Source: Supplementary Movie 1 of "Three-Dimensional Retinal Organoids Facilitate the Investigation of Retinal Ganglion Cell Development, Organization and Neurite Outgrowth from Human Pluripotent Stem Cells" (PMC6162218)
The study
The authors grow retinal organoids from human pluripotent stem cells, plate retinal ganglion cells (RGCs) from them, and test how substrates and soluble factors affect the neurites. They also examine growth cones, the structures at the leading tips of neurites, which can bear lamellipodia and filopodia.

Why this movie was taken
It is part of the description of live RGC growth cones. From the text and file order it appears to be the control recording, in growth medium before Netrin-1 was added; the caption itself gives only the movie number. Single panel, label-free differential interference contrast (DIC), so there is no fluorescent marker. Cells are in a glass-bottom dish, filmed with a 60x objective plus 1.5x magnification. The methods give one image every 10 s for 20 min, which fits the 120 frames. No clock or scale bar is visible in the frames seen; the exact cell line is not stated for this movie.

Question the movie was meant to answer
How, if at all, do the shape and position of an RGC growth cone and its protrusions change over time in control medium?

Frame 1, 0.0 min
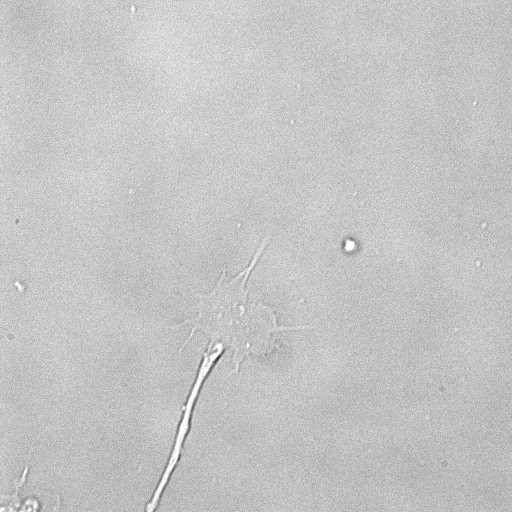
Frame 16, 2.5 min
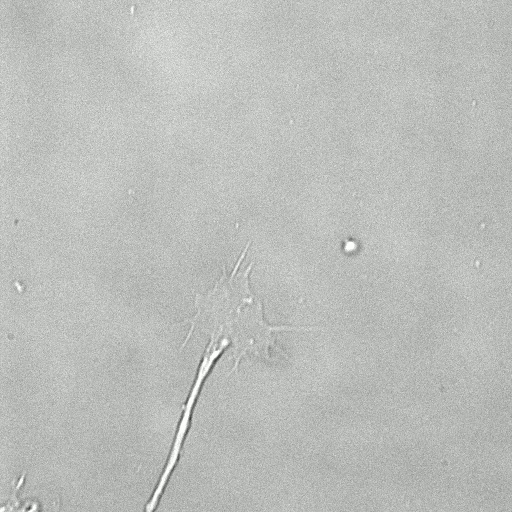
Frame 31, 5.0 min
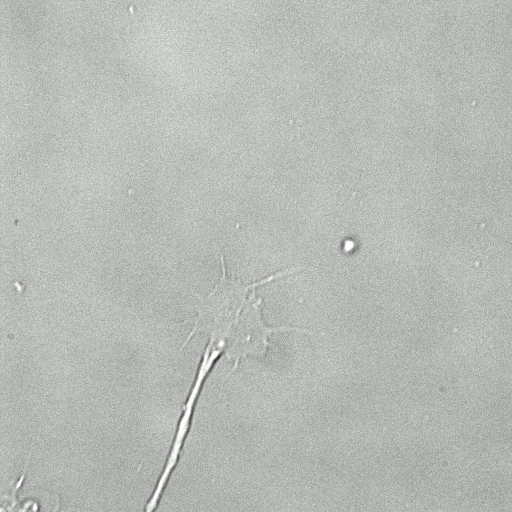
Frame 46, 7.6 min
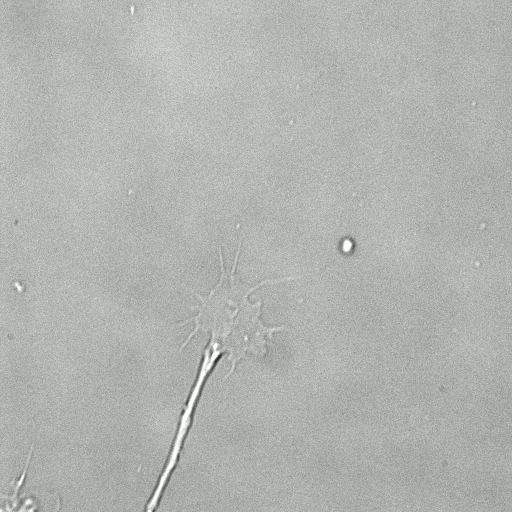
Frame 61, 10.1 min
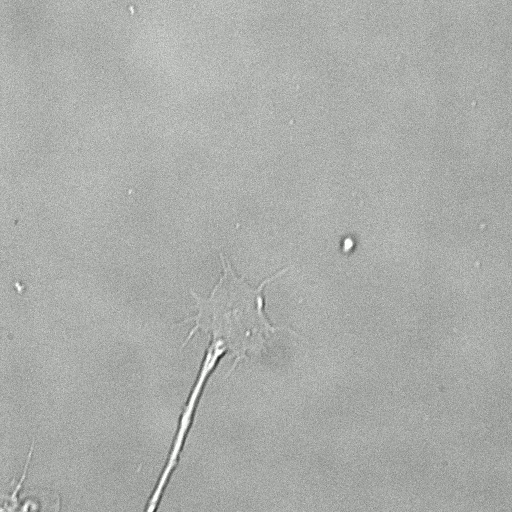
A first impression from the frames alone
Possible handed sweep: large filopodial swings and root slides mostly go clockwise, with one abrupt reset. As displayed, several of the largest lateral movements go the same way round the cone: the front filopodium from about 1.5 to 4.7 min, the later bend near 7 min, the new flank protrusion at 14.8-16 min, the root slide that follows, and the corner protrusion until about 18.7 min. The distal shaft also shifts to that side. Returns occur, notably the 50 degree flip within 10 s near 18.7 min, and there are clear exceptions: the first swing at 0-1.5 min, the front pair closing at 8-10 min and the late front filopodium. Work on rodent growth cones has described intrinsic right-handed filopodial rotation linked to myosin V and to biased neurite turning. A similar bias in human RGCs would be a cue-independent turning tendency that matters for Netrin-1 assays. The bias here is a guess from a few events.

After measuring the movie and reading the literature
Growth-cone filopodia show no clear preferred swing direction
In one human retinal growth cone the two widest filopodial swings went clockwise, but across all 13 protrusions that could be followed the swings in the two directions cancelled, so this movie gives no evidence of a built-in handedness.

What cannot be tested comes first. A handed turning tendency needs many cones, a known image orientation and a motor perturbation. This paper offers one suitable cone for 20 minutes, does not state whether the inverted-microscope image is mirrored, and perturbs no motor.

Within that cone the named events are real. The recording shows no drift or repeated frames. The front filopodium turns 44 degrees counter-clockwise, then 88-92 clockwise, then partly back. The flank protrusion sweeps 66 degrees clockwise. At frame 113 the corner filopodium flips counter-clockwise and one frame later is a dot on the margin, so the "reset" looks like part of a collapse.

The bias is not found. Of 13 swings of at least 15 degrees, five were clockwise (236 degrees) and eight counter-clockwise (260 degrees; p=0.89). Net orientation change over 13 filopodia is no different from zero (p=0.80). Angular position in four overlapping rings is also balanced, by a method that recovers an imposed rotation of 0.25 degrees per frame.

Some numbers point the other way. Both swings above 60 degrees are clockwise. Dropping two doubtful tracks leaves four clockwise (204 degrees) against six counter-clockwise (182 degrees). The pooled orientation drift is 0.04 degrees per frame with an interval from -0.25 to 0.31, so a modest bias, up to about 1.9 degrees per minute, is not excluded. The line-fit tracker follows imposed rotation in stable filopodia but is poor for short or fast ones. The first reader's impression therefore comes from two large events, which is too few.

The likely picture, inferred and not tested, is mechanical: attached filopodia hold their angle, while others are carried by a sliding margin or spring when released. The distal shaft does shift right, but mostly after frame 60, later than the largest swing.

Movie 2 cannot test filopodia because they are hardly resolved. Before Netrin-1 its cone throws ruffles mostly clockwise round the right flank. That is about five dependent events in one asymmetric cone, some of them inward collapse; after Netrin-1 the images are poorer. It is a lead only.

The source paper reports motility and forward distance; Figure 6, Figure 5 and the supplement contain no measure of handedness. The nearest paper opened reports right-screw filopodial rotation in 3D and clockwise neurite growth in mouse hippocampal neurons; filopodial twisting is known in other cells. Nothing positive is left as new here.

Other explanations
1. Intrinsic handed rotation (myosin V type), about 10%. For: both swings above 60 deg are clockwise (2 of 2) and a mouse precedent exists. Against: no net rotation; no perturbation; possible mirroring.

2. Regional effect, about 15%: remodelling of the right margin carries a few filopodia that way, perhaps with the shaft. For: both largest swings lie on the front-right. Against: right-sector sums are mixed (-35, +1, +11, +10 deg), and the largest swing precedes the shaft shift.

3. Selection by eye, compatible with the lead explanation: largest events noticed, many smaller returns not. Supported by the 5 against 8 count, weakened by the 2 against 0 count above 60 deg.

4. Stage drift or repeated frames: not seen.

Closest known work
Nearest opened: PMC5736583 (passages), Tamada and Igarashi 2017: net right-screw rotation and retraction of filopodia in 3D (8 mouse hippocampal growth cones) and clockwise neurite growth on 2D. Same: DIC, filopodial rotation. Differs: measured bias, 3D gel, mouse. It cites Tamada 2010 and Heacock and Agranoff 1977 (clockwise neurites from retinal explants), neither of which I read.

PMC8960877 (opened, passages): filopodia of several cell types rotate; 51% of 68 tips counter-clockwise seen from the tip, 9% clockwise, 40% unresolved.

PMC5711798 (opened, passages): human stem-cell RGC growth cones and guidance cues; no handedness in the passages returned.

PMC2819692, a guessed id for Tamada 2010, was unavailable.

Left as new: nothing positive; only an unmarked human RGC cone in which no bias was detected.

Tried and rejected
Saturated display, replaced by background-subtracted sheets. Ring tracking broke the large front swing into pieces, so line fits were added; their positive control works for stable filopodia and poorly for short or fast ones. Sector correlation in movie 1: -0.20 and +0.02 deg/step, and imposed 1 deg/frame recovered as 0.89-1.04 and -0.99 to -1.12. Its overlapping windows are not independent, so no p-value is given. My earlier statement that about 1 deg/min would have shown is kept for ring position only; for orientation the limit is looser. Movie 2 ruffles rejected as a test of filopodial rotation. Searches for a closer precedent: checks.

